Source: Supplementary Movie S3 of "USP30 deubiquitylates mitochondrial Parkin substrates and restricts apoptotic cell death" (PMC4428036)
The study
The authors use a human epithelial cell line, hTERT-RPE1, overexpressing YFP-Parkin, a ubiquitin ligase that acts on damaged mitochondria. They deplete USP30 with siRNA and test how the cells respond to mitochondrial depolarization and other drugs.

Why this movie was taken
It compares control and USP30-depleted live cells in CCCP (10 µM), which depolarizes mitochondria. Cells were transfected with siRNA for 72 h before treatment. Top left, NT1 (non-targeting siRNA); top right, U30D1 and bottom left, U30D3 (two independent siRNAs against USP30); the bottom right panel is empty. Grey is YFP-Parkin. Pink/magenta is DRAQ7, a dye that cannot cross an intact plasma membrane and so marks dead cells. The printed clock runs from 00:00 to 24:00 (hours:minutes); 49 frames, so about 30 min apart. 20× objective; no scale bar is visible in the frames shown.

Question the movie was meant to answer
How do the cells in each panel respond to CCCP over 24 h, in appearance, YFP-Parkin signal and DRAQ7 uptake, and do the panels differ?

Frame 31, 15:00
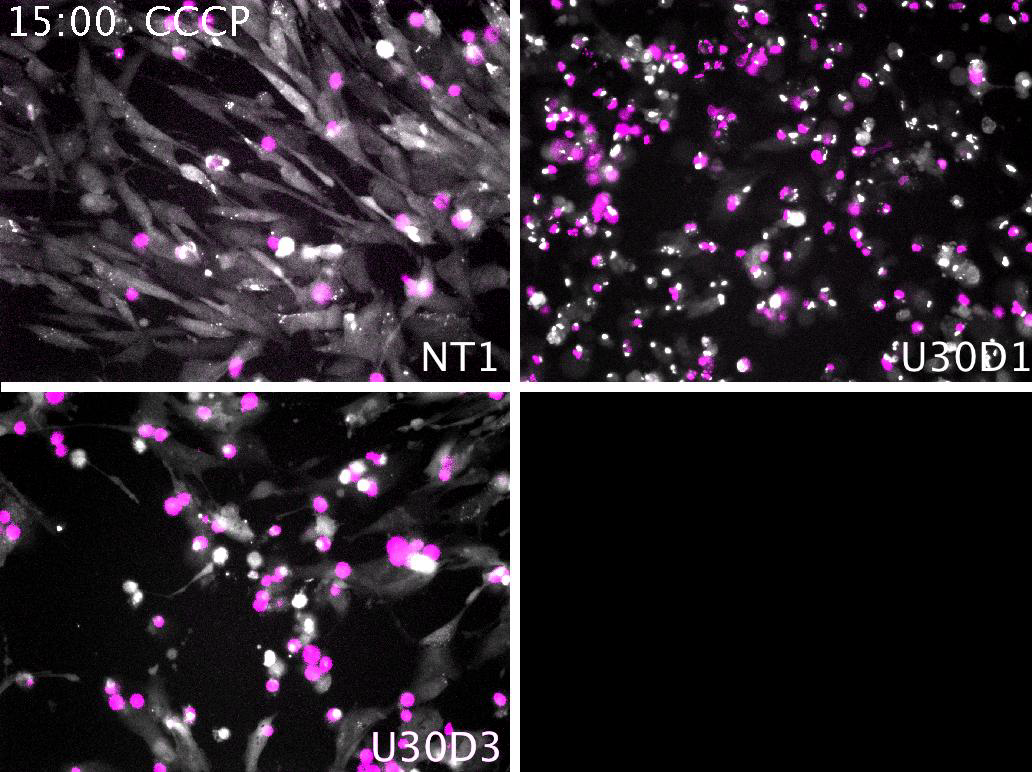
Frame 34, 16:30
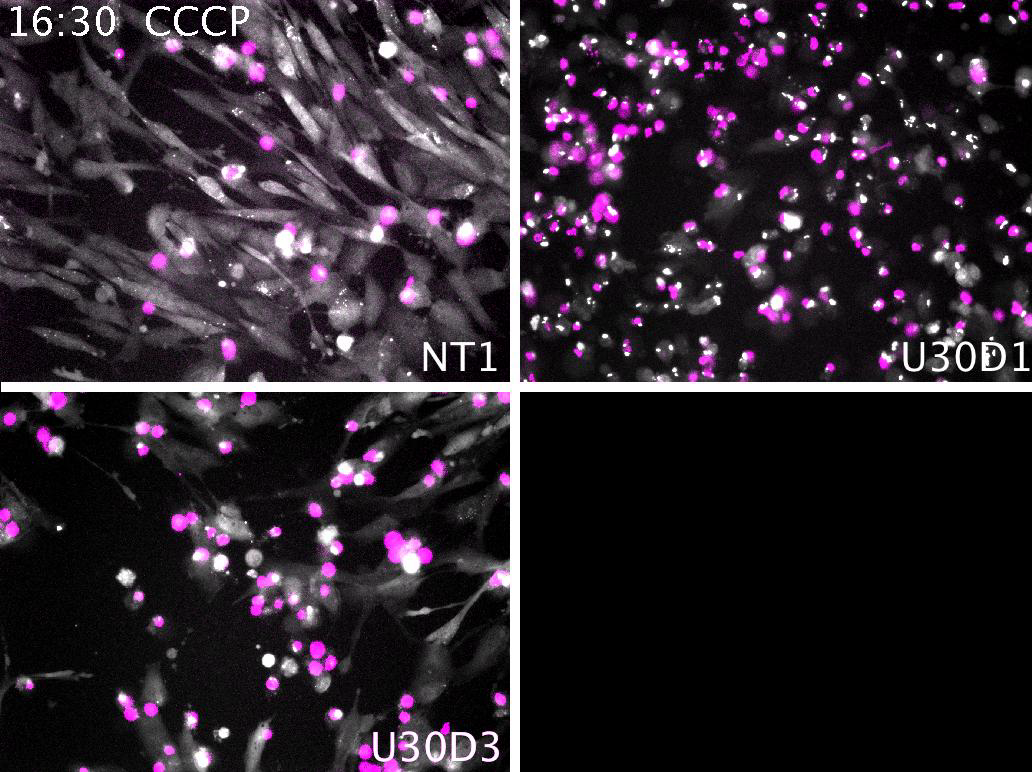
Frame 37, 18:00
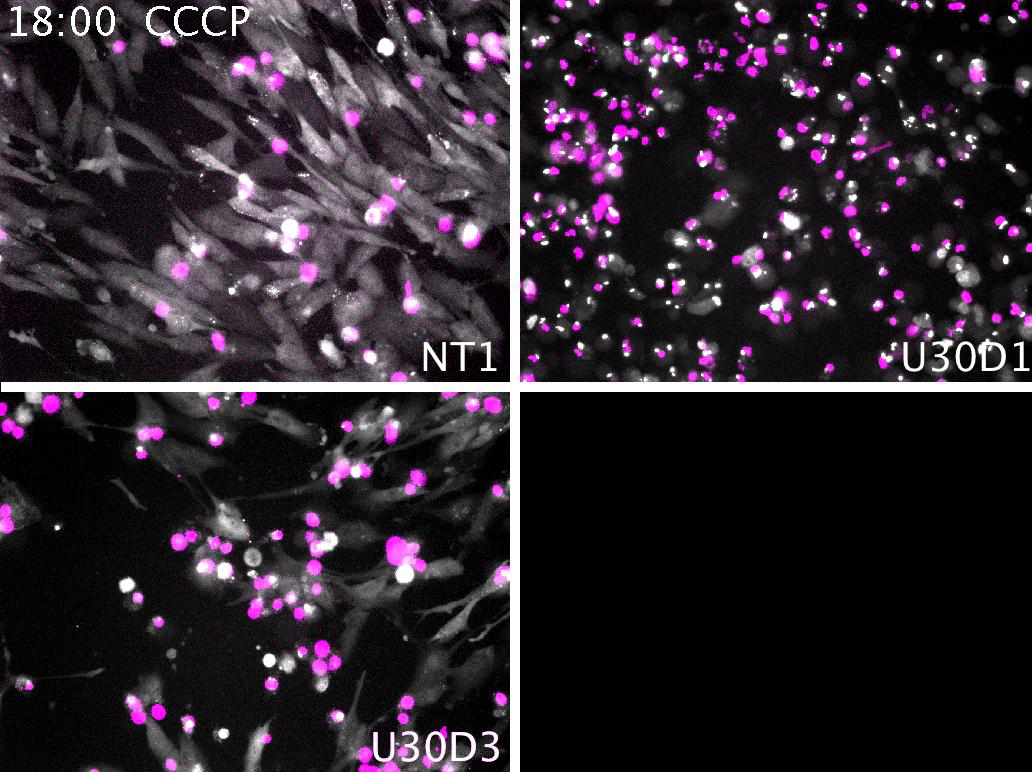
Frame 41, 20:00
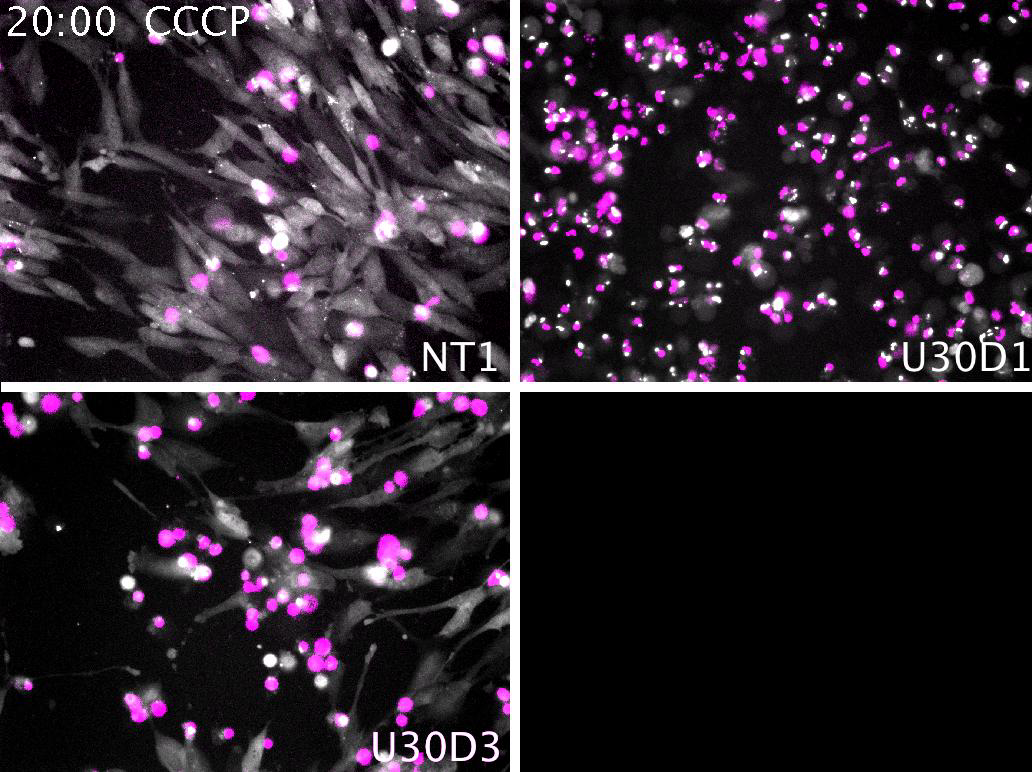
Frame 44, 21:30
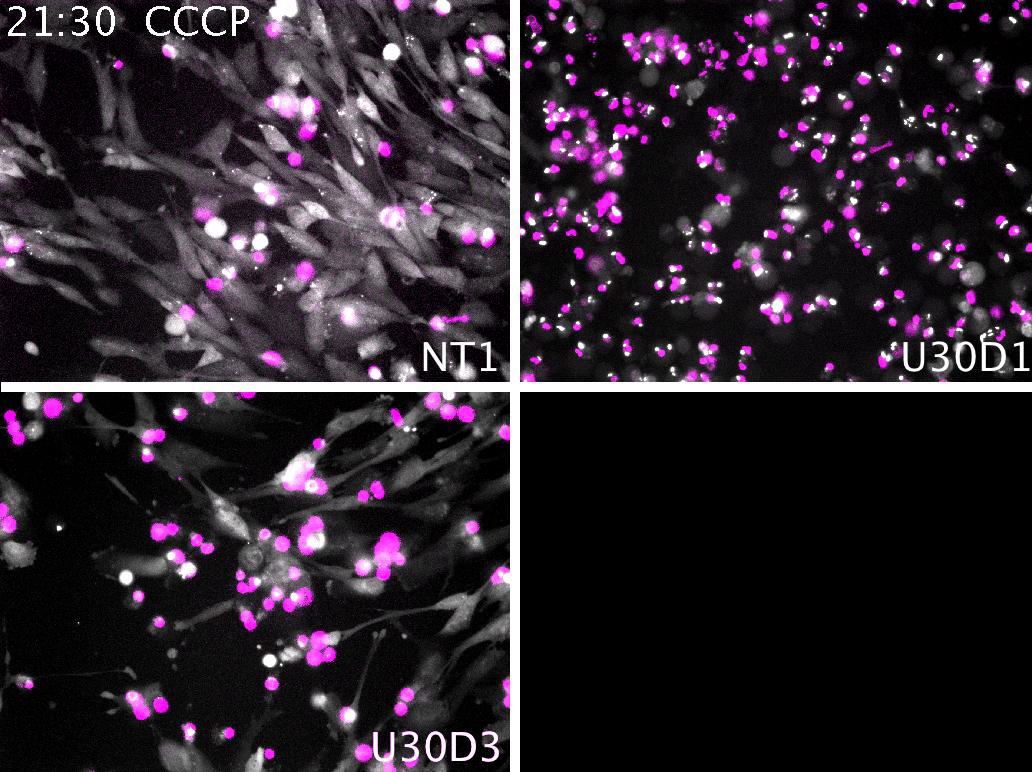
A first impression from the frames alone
A Parkin ball fades over hours into a hollow, target-like body without clear DRAQ7, then flattens. Seen: a ball beside brighter ones is already grey at about 14:00-15:00. It becomes a ring with a darker interior and a central spot at about 17:30-20:30, and looks mottled and flattened from 22:30, with no clear dye. Other U30D3 balls lose YFP abruptly as dye enters. Inference: slow fading with dye excluded is a different route. It could be swelling and vacuolation, recovery by re-spreading, or a corpse or live cell held in a neighbour's vacuole (entosis or engulfment, where the host shields it from dye and degrades the YFP). RPE1 comes from a phagocytic epithelium, which makes engulfment plausible.

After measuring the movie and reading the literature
A grey cell fragment widens rather than fades
One grey ball that seems to fade over ten hours mostly spreads its glow over a wider area; it is probably, but not provably, a large piece of cytoplasm left when a dying cell collapsed.

Said first: the tests that would settle what this body is (a DNA dye that enters live cells, a membrane marker, z-stacks) cannot be run on this movie, and everything below rests on one body.

The first reader saw a round YFP-Parkin body in the U30D3 panel turn grey, become a ring and then a mottled disc, without dye. The sequence is real. Dye is absent or very weak: R-G is 1.5-6.5, while an adjacent ball rises from 6 to above 150.

The body does not clearly lose YFP. Its centre dims from 197 to 95 display units between frames 31 and 45, while its edge moves from about 10 to 15-16 px and the integrated signal scatters between 41 and 61 thousand with no sustained fall to frame 48. Frame 49 is lower (36 thousand) on a raised background. The apparent fade is therefore mainly widening. A smaller severed process tip keeps its central brightness (104-111) from frame 25, though its total falls by about 13-25% over its life.

The origin is visible by eye. At frames 22-26 a flat cell collapses to the left, and its right-hand processes gather into a grey lump that becomes this body at frames 27-29. The cell body on the left takes dye at frame 29. A large cytoplasmic piece, perhaps without a nucleus, is the best reading, at about 50%. DRAQ7 needs DNA, so lack of dye need not mean shelter. Against this, the body holds as much YFP as a whole dying ball and more than several thin live cells, so a whole cell that rounded and re-spread stays at about 30%.

Entosis during the dimming is unlikely, because the body lies in dark background to frame 38. A live neighbour then arrives: the gap brightens from frame 39 and has gone by 45. The body widens fastest at 41-44, but it had already widened somewhat and dimmed before that, so contact is a coincidence in time and not a shown cause. Uptake, re-spreading, swelling and defocus all remain possible.

The sequence was seen in 0 of the 2 other movies long enough to show it; two more end at 12 h. It says nothing about USP30.

The parts of the paper opened do not describe it; Supplementary Figures S1-S5 were not opened. The nearest known result is the rounding of retraction-derived, DNA-free pieces of apoptotic cells (PMC12528690). Only size and late widening are left as unusual.

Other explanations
1. A whole cell that rounded and re-spread (about 30%). For: no dye, retained YFP in a whole-ball amount, shape changes at frames 29-33, widening. Against: forms from processes of a dying cell; no nuclear outline; the dim centre at frame 39 is only about 6-8 px wide.

2. Uptake by the neighbour at frames 41-49 (about 25%, compatible with either identity). For: the lamella closes the gap at 39-45 as the body changes; RPE1 can take up apoptotic material (PMC10356898). Against: the body widens instead of shrinking; no fall in YFP up to frame 48; the frame-49 drop (36k) could be the start of loss or background.

3. Entosis or a host vacuole during the dimming (under 5%). Against: it lies in dark background to frame 38, with no visible YFP-positive host. A host with very low YFP cannot be strictly excluded.

4. Lysis or YFP degradation (about 5%). Against: no sustained fall in integrated YFP.

5. Defocus (about 15% as a main contributor to the ring and widening). A defocused ball also widens with constant total and can show rings. Against: nearby debris stays sharp and fine mottling is visible at 45-47. Not testable without z.

6. Bleaching (under 5%). The control fragment's central mean is steady (104-111 at frames 25-46), but its total falls from 9.3k to 7.6-8.1k (10.6k at frame 22), so a decline of about 13-25% from bleaching or shrinkage is not excluded. It is too small to explain a halving of the centre.

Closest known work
NEAREST: PMC12528690 (opened, passages). Apoptotic adherent cells retract and leave membrane footprints, with no nuclear DNA by Hoechst, that round into vesicles of about 2 µm and are taken up by phagocytes. Same: retraction-derived pieces that round up. Differs: this body is several times larger, and its lack of DNA is only inferred. Left as new: at most the size and the late widening with mottling, in one body.

PMC4490561 (opened, passages): monocyte beaded apoptopodia shed bodies that exclude nuclear material; beaded apoptopodia were not found in the epithelial cells tested.

PMC12401683 (opened, passages): apoptotic bodies are intact at first and can lyse later under NINJ1 control.

PMC10356898 (opened, passages): RPE1 cells perform efferocytosis, with cups of about 2-5 µm, far smaller than this body.

PMC4428036 (source, opened): does not mention it.

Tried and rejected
A fixed background patch beside the body was contaminated by the next ball before frame 40 and gave nonsense totals; replaced by the upper-left sector. The automated survey found the target but also letters, Parkin aggregates and live cells, and its D1 list was cut off; its counts were not used. Hand-checked strips cover only U30D3, S1 NT1 and S2 DMSO; NT1 and U30D1 of this movie were not hand-checked. The dye-free S1 NT1 ball at (264,193) was rejected as a repeat: its total rises from 12k to 34k. Boxes for the lump at frames 23-26 included part of a saturated ball and were not used.

